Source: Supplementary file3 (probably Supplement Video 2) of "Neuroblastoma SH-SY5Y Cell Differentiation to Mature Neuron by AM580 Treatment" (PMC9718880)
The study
The authors treat the human neuroblastoma cell line SH-SY5Y with AM580, a selective agonist of retinoic acid receptor alpha, and ask what it does to the cells' shape, gene expression and electrical activity.

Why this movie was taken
It is one of two time-lapse recordings of the same view of one culture, before and after adding AM580. From the file order and larger size this is probably the recording with 1 µM AM580, said to cover 4 days; the file's caption does not say so, and the other recording is of the culture before the drug. Single panel, live cells in transmitted light (it looks like phase contrast), with no fluorescent marker. Cells were kept at 37 °C with 5% CO2 on an Olympus CKX41 inverted microscope. The paper says playback is 1800 times real speed, so one second of video is about 30 min. Many frames are repeats. No clock or scale bar is visible in the frames shown.

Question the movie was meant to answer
How do the shape, processes and behaviour of the cells change, if at all, over time in this condition?

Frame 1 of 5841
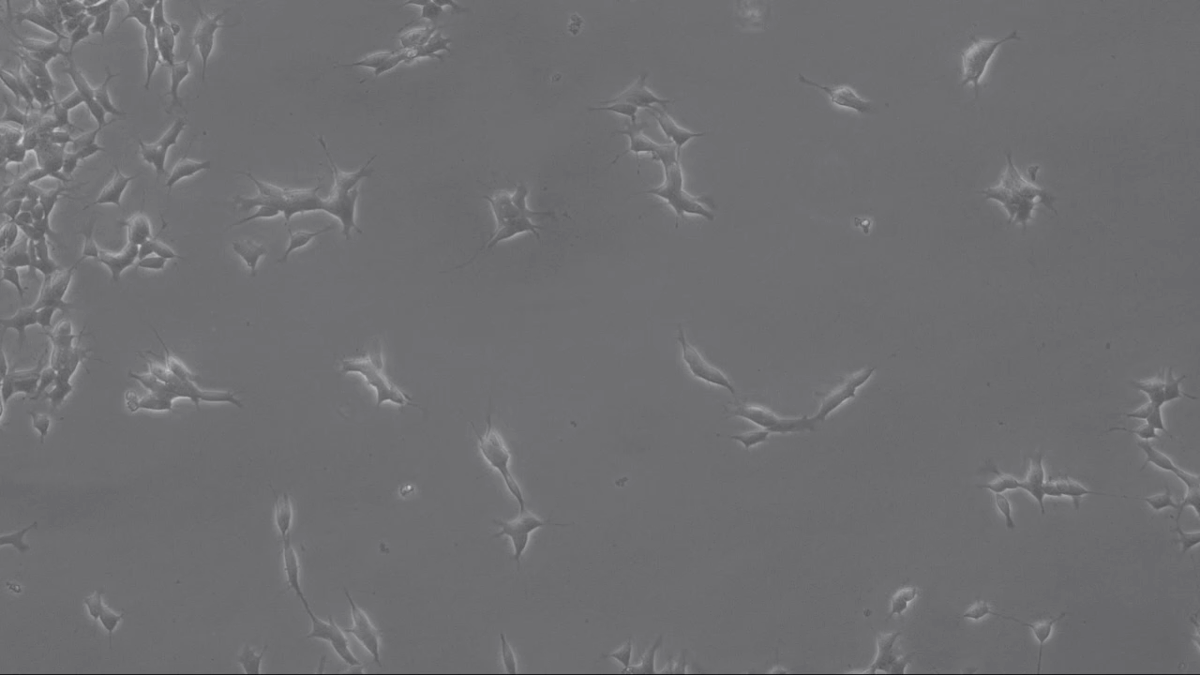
SH-SY5Y cells are neuroblasts of sympathetic lineage, derived from a neuroblastoma: they keep dividing, yet retain the machinery to become neuron-like. Each cell grips the dish through adhesions and pushes out actin-driven filopodia and lamellipodia; a protrusion becomes a lasting neurite only when microtubules invade and stabilise it. AM580 enters the cell and binds RARα, which pairs with RXR on retinoic acid response elements and swaps corepressors for coactivators. Because this works through transcription, any shape change should build over many hours to days, and in other work retinoids slow division and promote neurite growth in these cells.

At the start the culture looks healthy, adherent and largely undifferentiated. Most cells are spindle-shaped or polygonal with short, tapering processes, many no longer than the cell body, and fine spikes at their edges suggest active probing of the substrate. Cells gather in small clusters and end-to-end chains, probably from recent divisions plus cell-cell adhesion, beside one dense colony with open substrate around it. A few pairs are already joined by thin processes, so neurite-like extensions alone cannot be credited to the drug. The useful tests will be sustained elongation, branching, contacts, migration and cell number.

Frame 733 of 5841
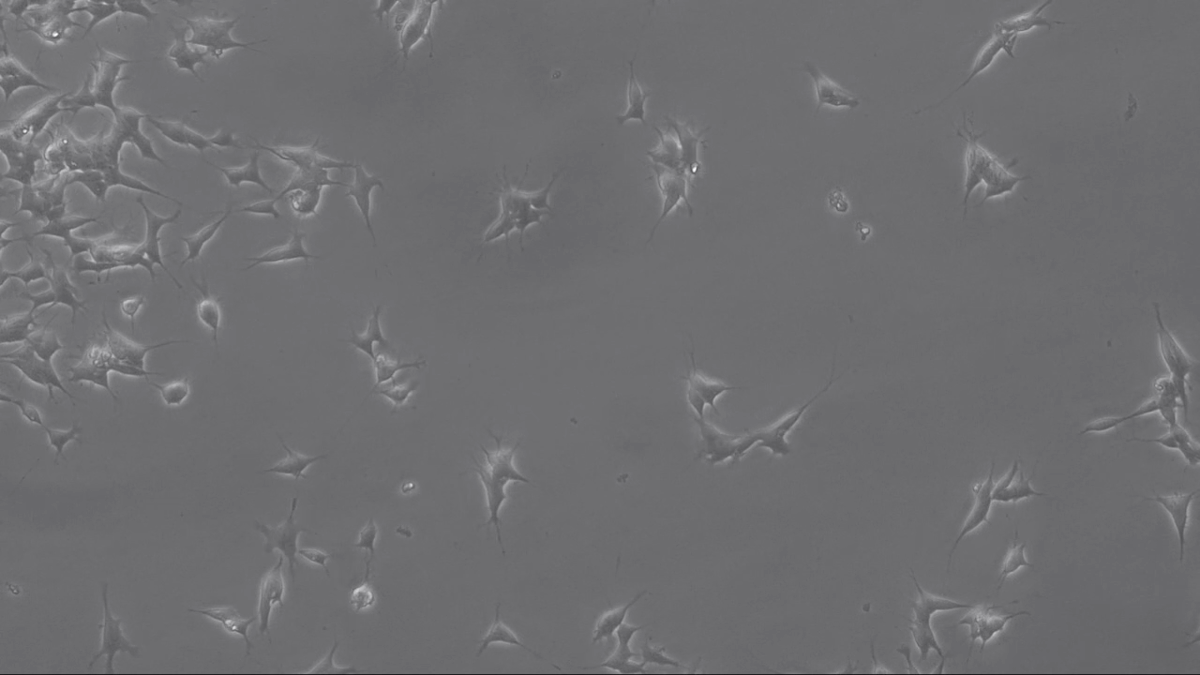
Over roughly the first 12 hours, if the recording spans four days, the cells are mainly migrating, remodelling and dividing rather than building stable neurites. The dense colony loosens: cells at its margin spread and advance into open substrate, leaving gaps and bridging strands, while neighbouring small clusters repeatedly stretch, compact and regroup. This fits actin-driven protrusion, myosin contraction and turnover of cell-cell adhesions.

Processes remain provisional. The thin link between the two cells below and just left of the centre is lost within the first hour or so as they draw together into a compact cluster, and spindle cells become polygonal and back again. Some tapering processes are now long, but such extensions have been coming and going, so microtubule stabilisation has probably not yet taken hold.

Some rounded cells are in mitosis: near 4 and again near 8 hours a spindle cell retracts, stays round for about half an hour, cleaves into two lobes and respreads. Others respread without dividing. The neuroblasts are therefore still cycling, and nothing here separates RARα-driven transcription from ordinary behaviour.

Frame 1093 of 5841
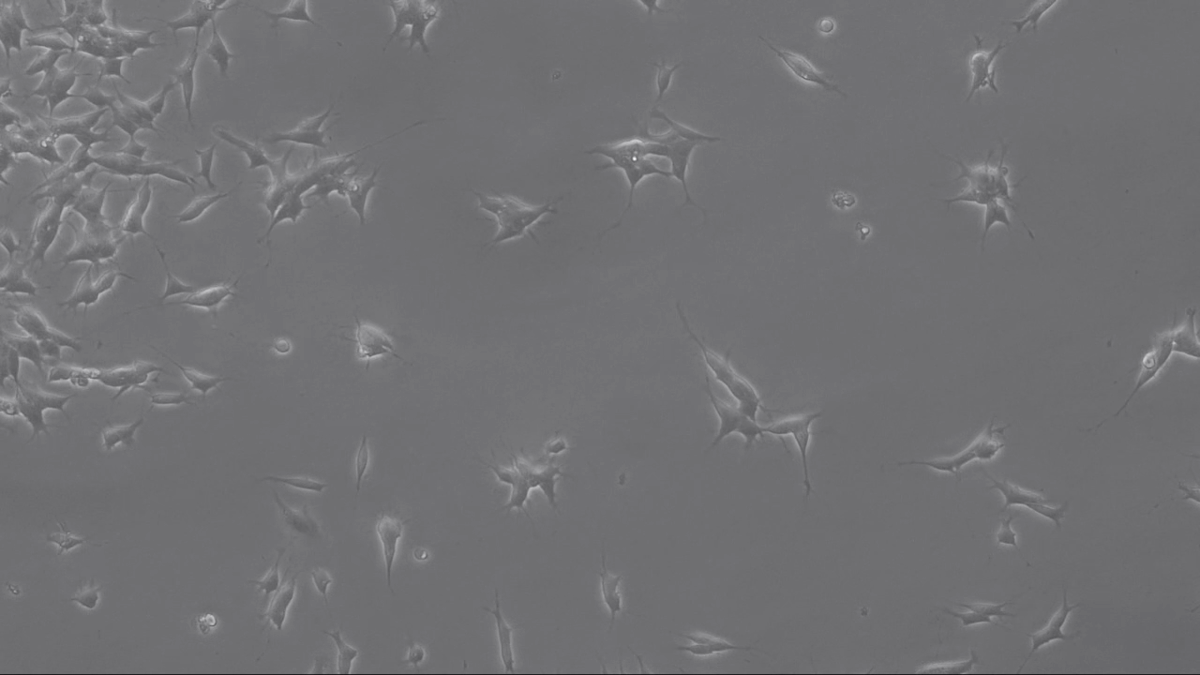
Around 12 to 18 hours, if the recording spans four days, the neuroblasts are still exploring, and no lasting shift toward neuronal shape is visible. Cells at the colony margin link into outward chains and then break them, leaving spindle cells and loose pairs in the open substrate. Such cycles suggest cell-cell adhesions that form and fail under actomyosin pull.

The trio below the centre is informative: its members stay in contact throughout, yet the long process that reached away from the group at the start is gone, and new ones now point in other directions. Contact is outlasting any individual process, so the cells are probably re-polarising rather than consolidating an axon-like neurite. The upper-central cluster flattens from a compact group into a broad star with long, tapering extensions, but whether these persist is untested. A few cells round up and others respread, without a clearly traceable division. Early RARα transcription remains possible but has no distinct visible signature yet.

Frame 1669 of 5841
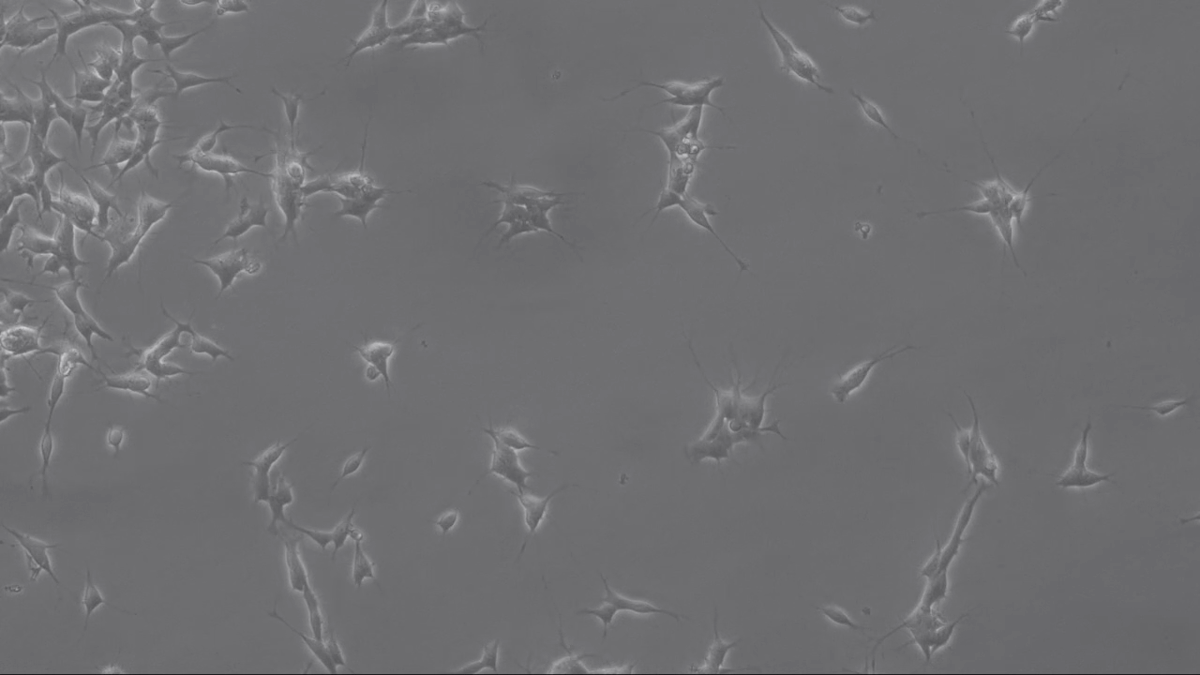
From roughly 18 to 27 hours, if the recording spans four days, the neuroblasts remain motile but increasingly align end to end. At lower right, a cluster near the field's edge stretches into a multicellular strand, which by now touches the pair above it; a second chain forms at lower left. These strands contain cell bodies, so they are not single neurites. Cell-cell adhesion and shared traction could build them, perhaps aided by cells following one another.

Contacts are still reversible: colony cells bridge to the neighbouring outlying cluster, then that connection breaks within about two hours. The upper-central group did not keep its star shape but became a column. The trio sheds a spindle cell within the first two hours; that cell stays nearby and touches the group again at times, while the rest gather into a tighter cluster with new upward processes.

The star-shaped group at right is more suggestive. It compacts, then re-extends several thin processes, some longer than its body. That could be early neurite growth, but with such turnover elsewhere, only persistence would support microtubule stabilisation or an RARα effect.

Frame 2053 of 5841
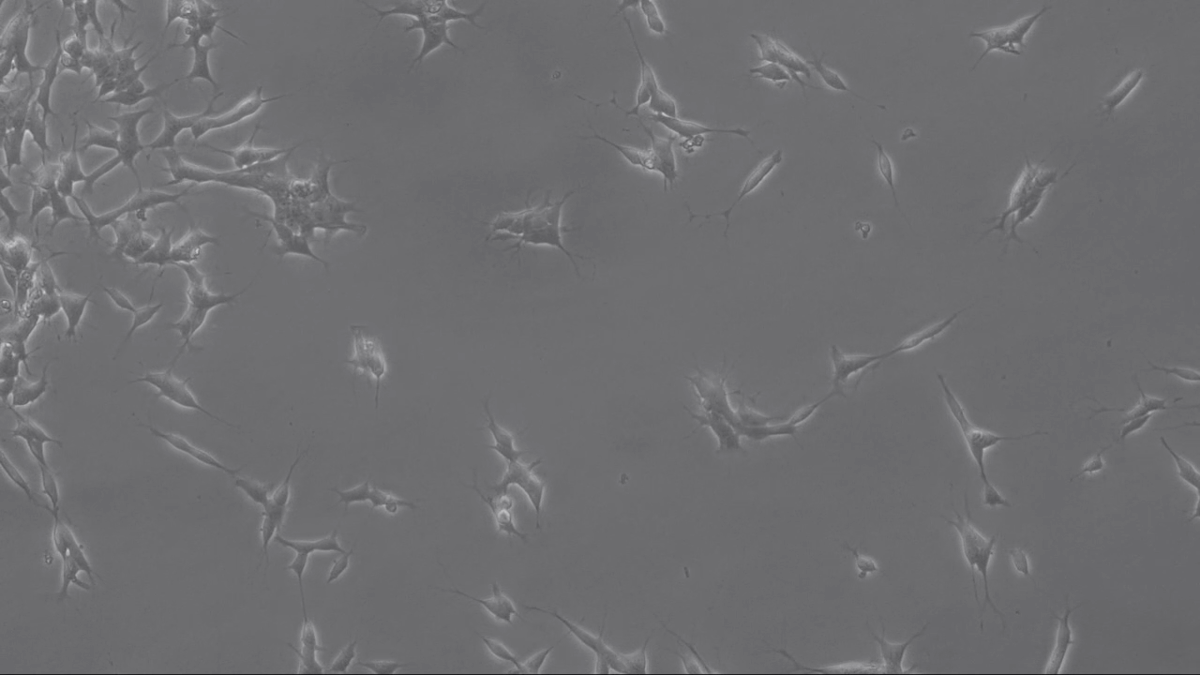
From about 27 to 34 hours, if the recording spans four days, the neuroblasts keep exchanging partners, and the neurite-like processes flagged earlier fail the persistence test. The star-shaped group at right redraws its arms into a cross, elongates, then compacts; it now has mostly short spikes. Protrusions that collapse this fully were probably not stabilised by microtubules.

The long strand at lower right parts within the first hour or so, and the upper-central column disperses into smaller groups and single cells, one trailing a slender, forked process. Meanwhile the cluster below the centre sends an arm outward midway through, which now meets a chain of elongated cells. Adhesion and traction can explain both making and breaking. At lower right, one cell rounds up near 33 hours and cleaves into two daughters that respread as spindles, so division continues.

Across the open field the cells have changed even though single processes fail: near 31 hours, fine-process length per unit cell area is about twice its value near 24 hours and above anything in the pre-drug recording. That timing suits a transcriptional response, but without an untreated culture of the same age it cannot be assigned to RARα.

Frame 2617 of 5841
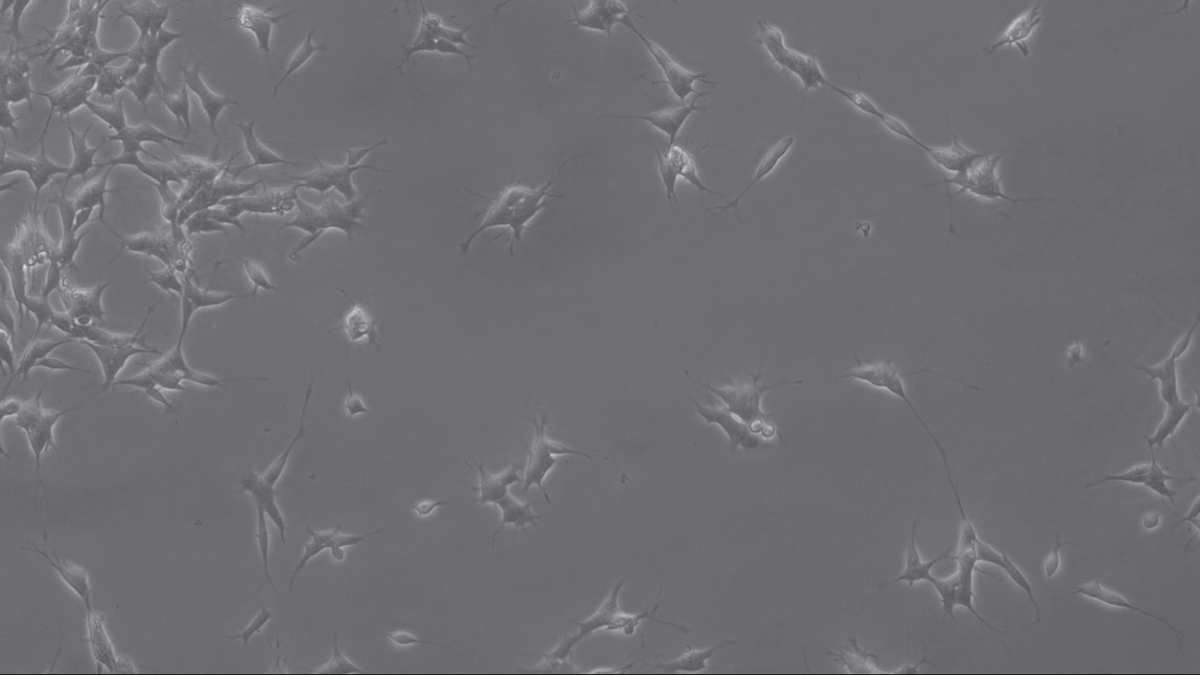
From about 34 to 43 hours, if the recording spans four days, the neuroblasts begin to link over longer distances, and fine processes per cell area stay at about twice their 24-hour level. An elongated pair at upper right holds a fine extension toward the star-shaped group for several hours. That group moves and puts out an arm of its own, contact follows, and cell bodies then string out along the path into a chain. The process probably reached and adhered first, and traction drew cells after it. Some microtubule support is plausible, but here it guides migration rather than staying as an axon-like neurite.

The cluster below the centre loses its chain within about two hours and recompacts. What is left of that chain moves to a cluster at lower right while one cell stays behind, so from about 39 hours the two are joined by a thread several body lengths long. It is probably a tether stretched as they separate, although a neurite is possible. The colony margin condenses, then respreads and bridges downward; one margin cell rounds up near 40 hours and divides in two. Process length now hints at neuronal shape, but untreated cells could do this too.

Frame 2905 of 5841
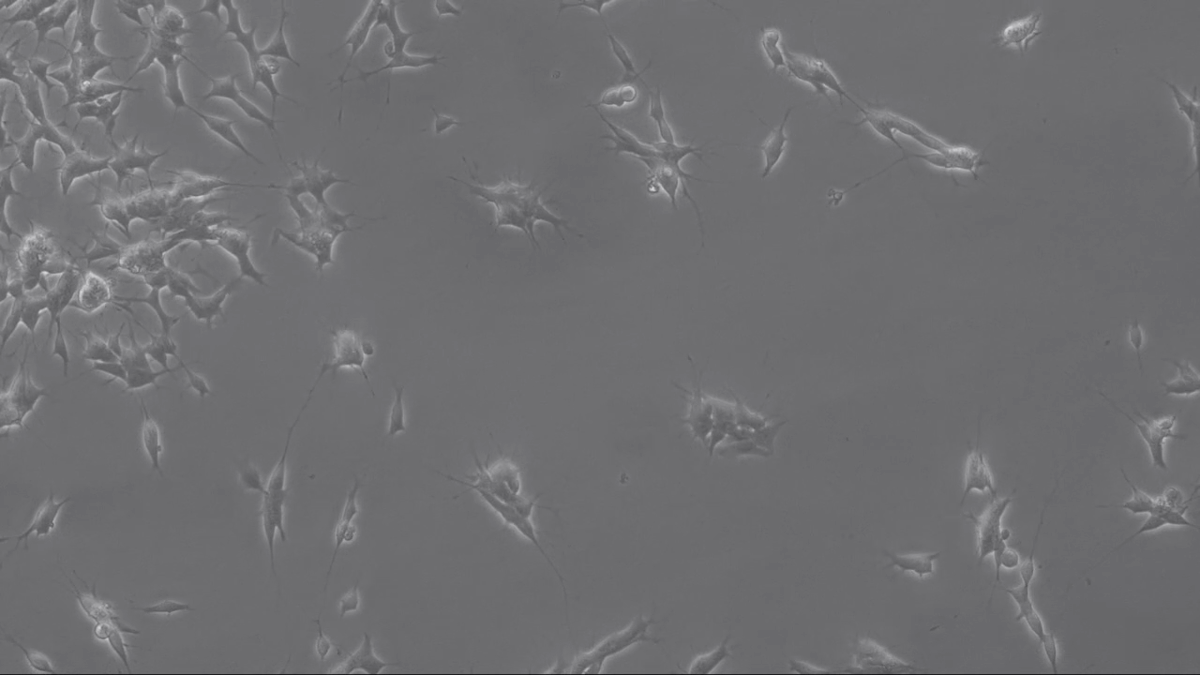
From about 43 to 48 hours, if the recording spans four days, the neuroblasts give the two kinds of long process different fates. At lower right, the thread from the lone cell to the cluster holds for several hours but shortens steadily until the cell body reaches its partners. That fits an adherent leading process or tether under actomyosin tension, ending in migration rather than a stable axon.

The spindle pair at lower left is more neurite-like. It stays nearly in place and keeps one long upward process throughout, which by now appears to meet the cell above. Such persistence with a stationary cell body probably involves microtubule support, but one process does not show an RARα effect.

Elsewhere, turnover continues. At the start, a rounded cell in the cluster below the centre cleaves in two and both halves settle back into the group, so this cluster also renews itself by division. The upper-right chain sprouts a side branch that separates as a spindle cell, and its remaining members thin out to a slender link. A group at the colony edge detaches, trailing fine processes, while the colony core compacts. One bright, rounded cell there could be mitotic or losing adhesion.

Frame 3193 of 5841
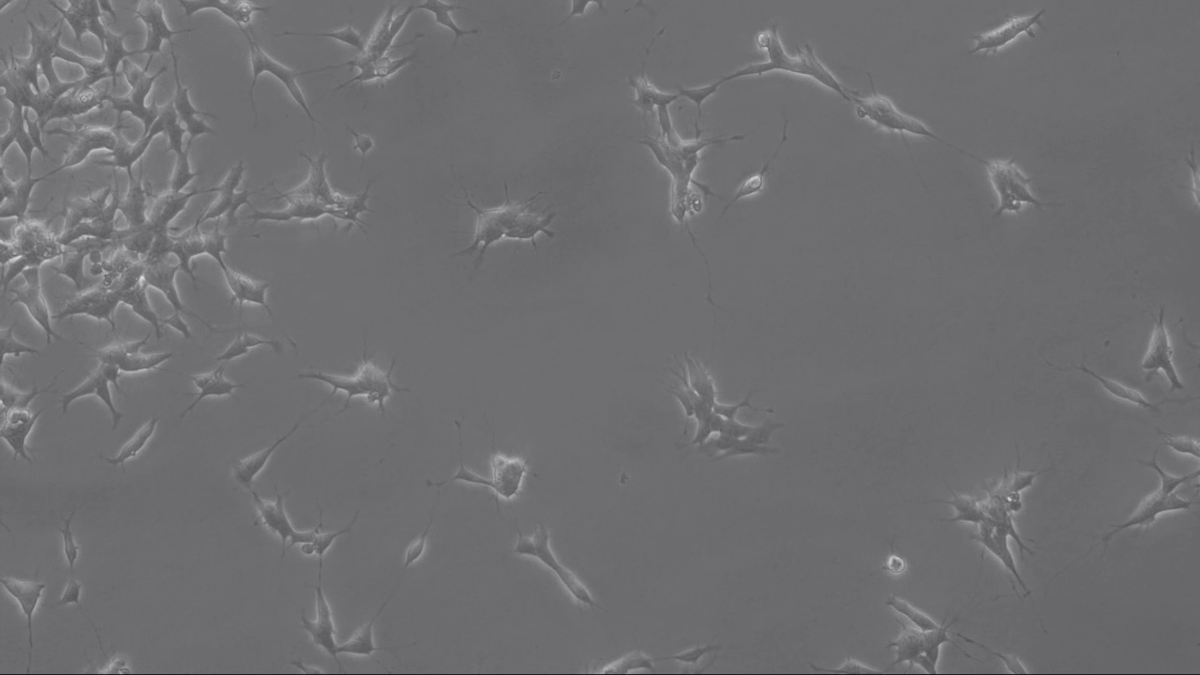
From about 48 to 52 hours, if the recording spans four days, the neuroblasts build longer-range contacts, but still without a stable network. The upper-central group sends a long, fine process downward that appears to reach the cluster below the centre about two-thirds of the way through, then shortens, leaving a thin, beaded remnant. Meanwhile it contacts the upper-right pair, and those cells stretch along the link into a chain. As before, a process touches first and traction probably brings the bodies after it.

The lower-left process needs a revised reading: it lasts another three hours or so, but its cell then leaves its neighbour and moves up along it, so it served as a leading process rather than an axon. A cluster nearby spreads into a star, stretches and splits into a compact group and a separate spindle.

The colony extends and withdraws marginal arms. Its bright, rounded cell soon loses that form, without a traceable division. Long processes remain frequent, but their turnover still shows no clear RARα-driven commitment.

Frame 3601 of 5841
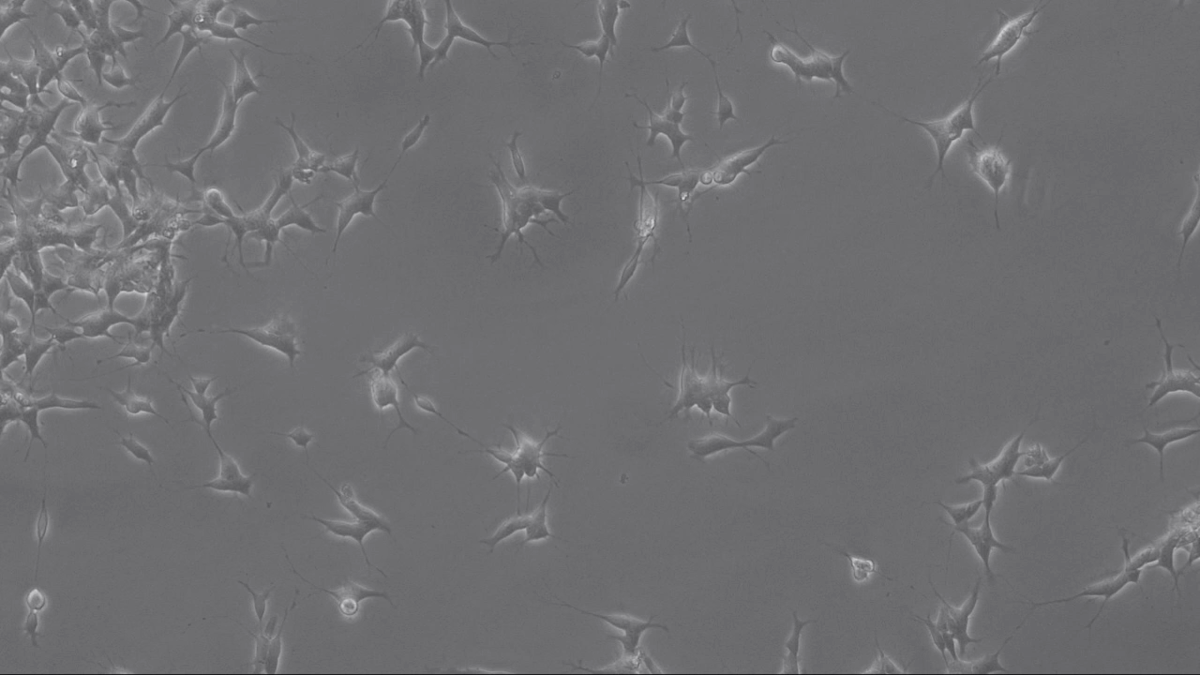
From about 52 to 59 hours, if the recording spans four days, the neuroblasts mostly break chains into smaller groups, so adhesion and traction still dominate over lasting wiring. The upper-right chain first stretches toward the lone cell at far right. It then thins to a thread and parts, one side compacting and the other pairing with that cell. The upper-central group likewise divides into smaller groups.

Below the centre, a spindle-like unit separates from the cluster but stays beside it for hours, while the remaining cells send up a comb of fine processes. Leaving a group therefore need not lead to long-range migration.

The cells are still cycling: near 53 hours, a round cell at lower right becomes two-lobed and respreads, as in cytokinesis. A second rounding there late on is different: two unequal round bodies come together into a lobed clump, so blebbing or reattachment is as likely as division. At the colony edge, an outlying cluster bridges to the colony, separates, then rejoins through a branched chain. Fine-process length per cell area stays about three times its value in the first hours, but no single process persists and the cause is not shown.

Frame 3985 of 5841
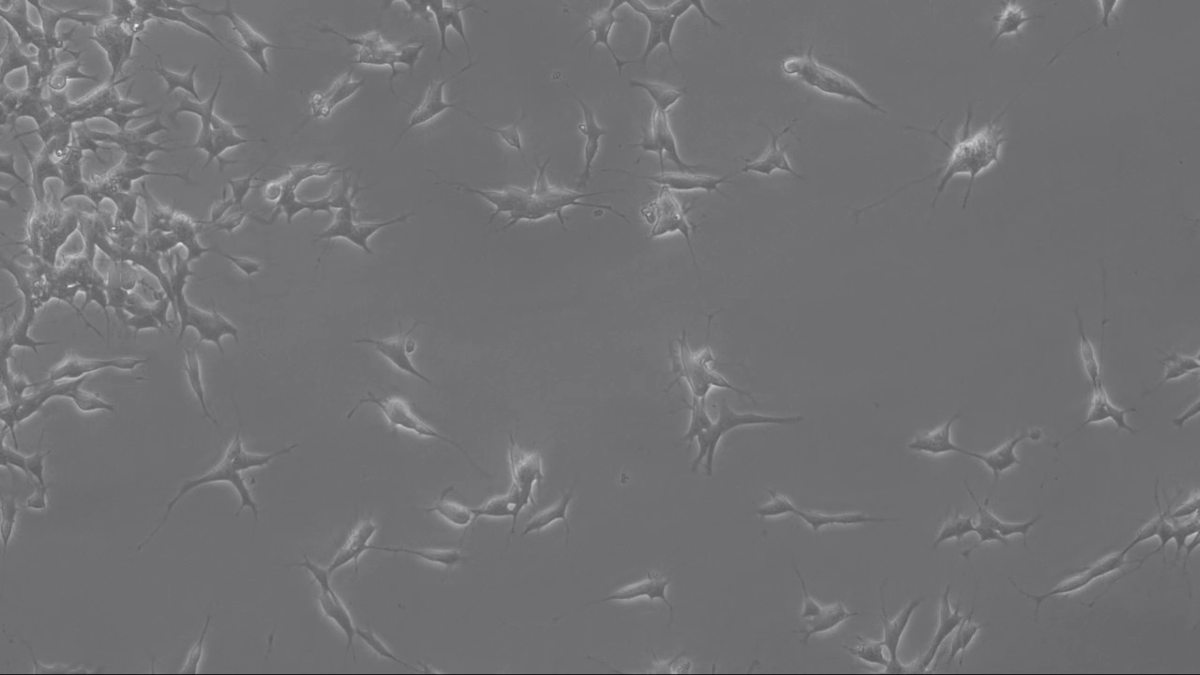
From about 59 to 65 hours, if the recording spans four days, the neuroblasts keep regrouping, but one process now lasts longer than its neighbours. Below the centre, the separated spindle-like unit rejoins its cluster within about two hours, then keeps a long sideways process for roughly four more while the pair stays put. Microtubule support is plausible, although earlier candidates failed later.

The far-right pair draws together within an hour or so and remains compact, still bearing fine processes, so contact again precedes contraction. The upper-central groups coalesce and then split apart, while the neighbouring cluster flattens into a long, two-ended form.

The lobed cell at lower right respreads into a spindle within about an hour, which argues against death. Nearby, around 62 hours, another cell rounds up between its neighbours, cleaves into two and the daughters respread, so division and process growth go on side by side.

At the colony edge, bridges form and fail, and cells push outward. A RARα-specific effect is still not separable from ordinary motility.

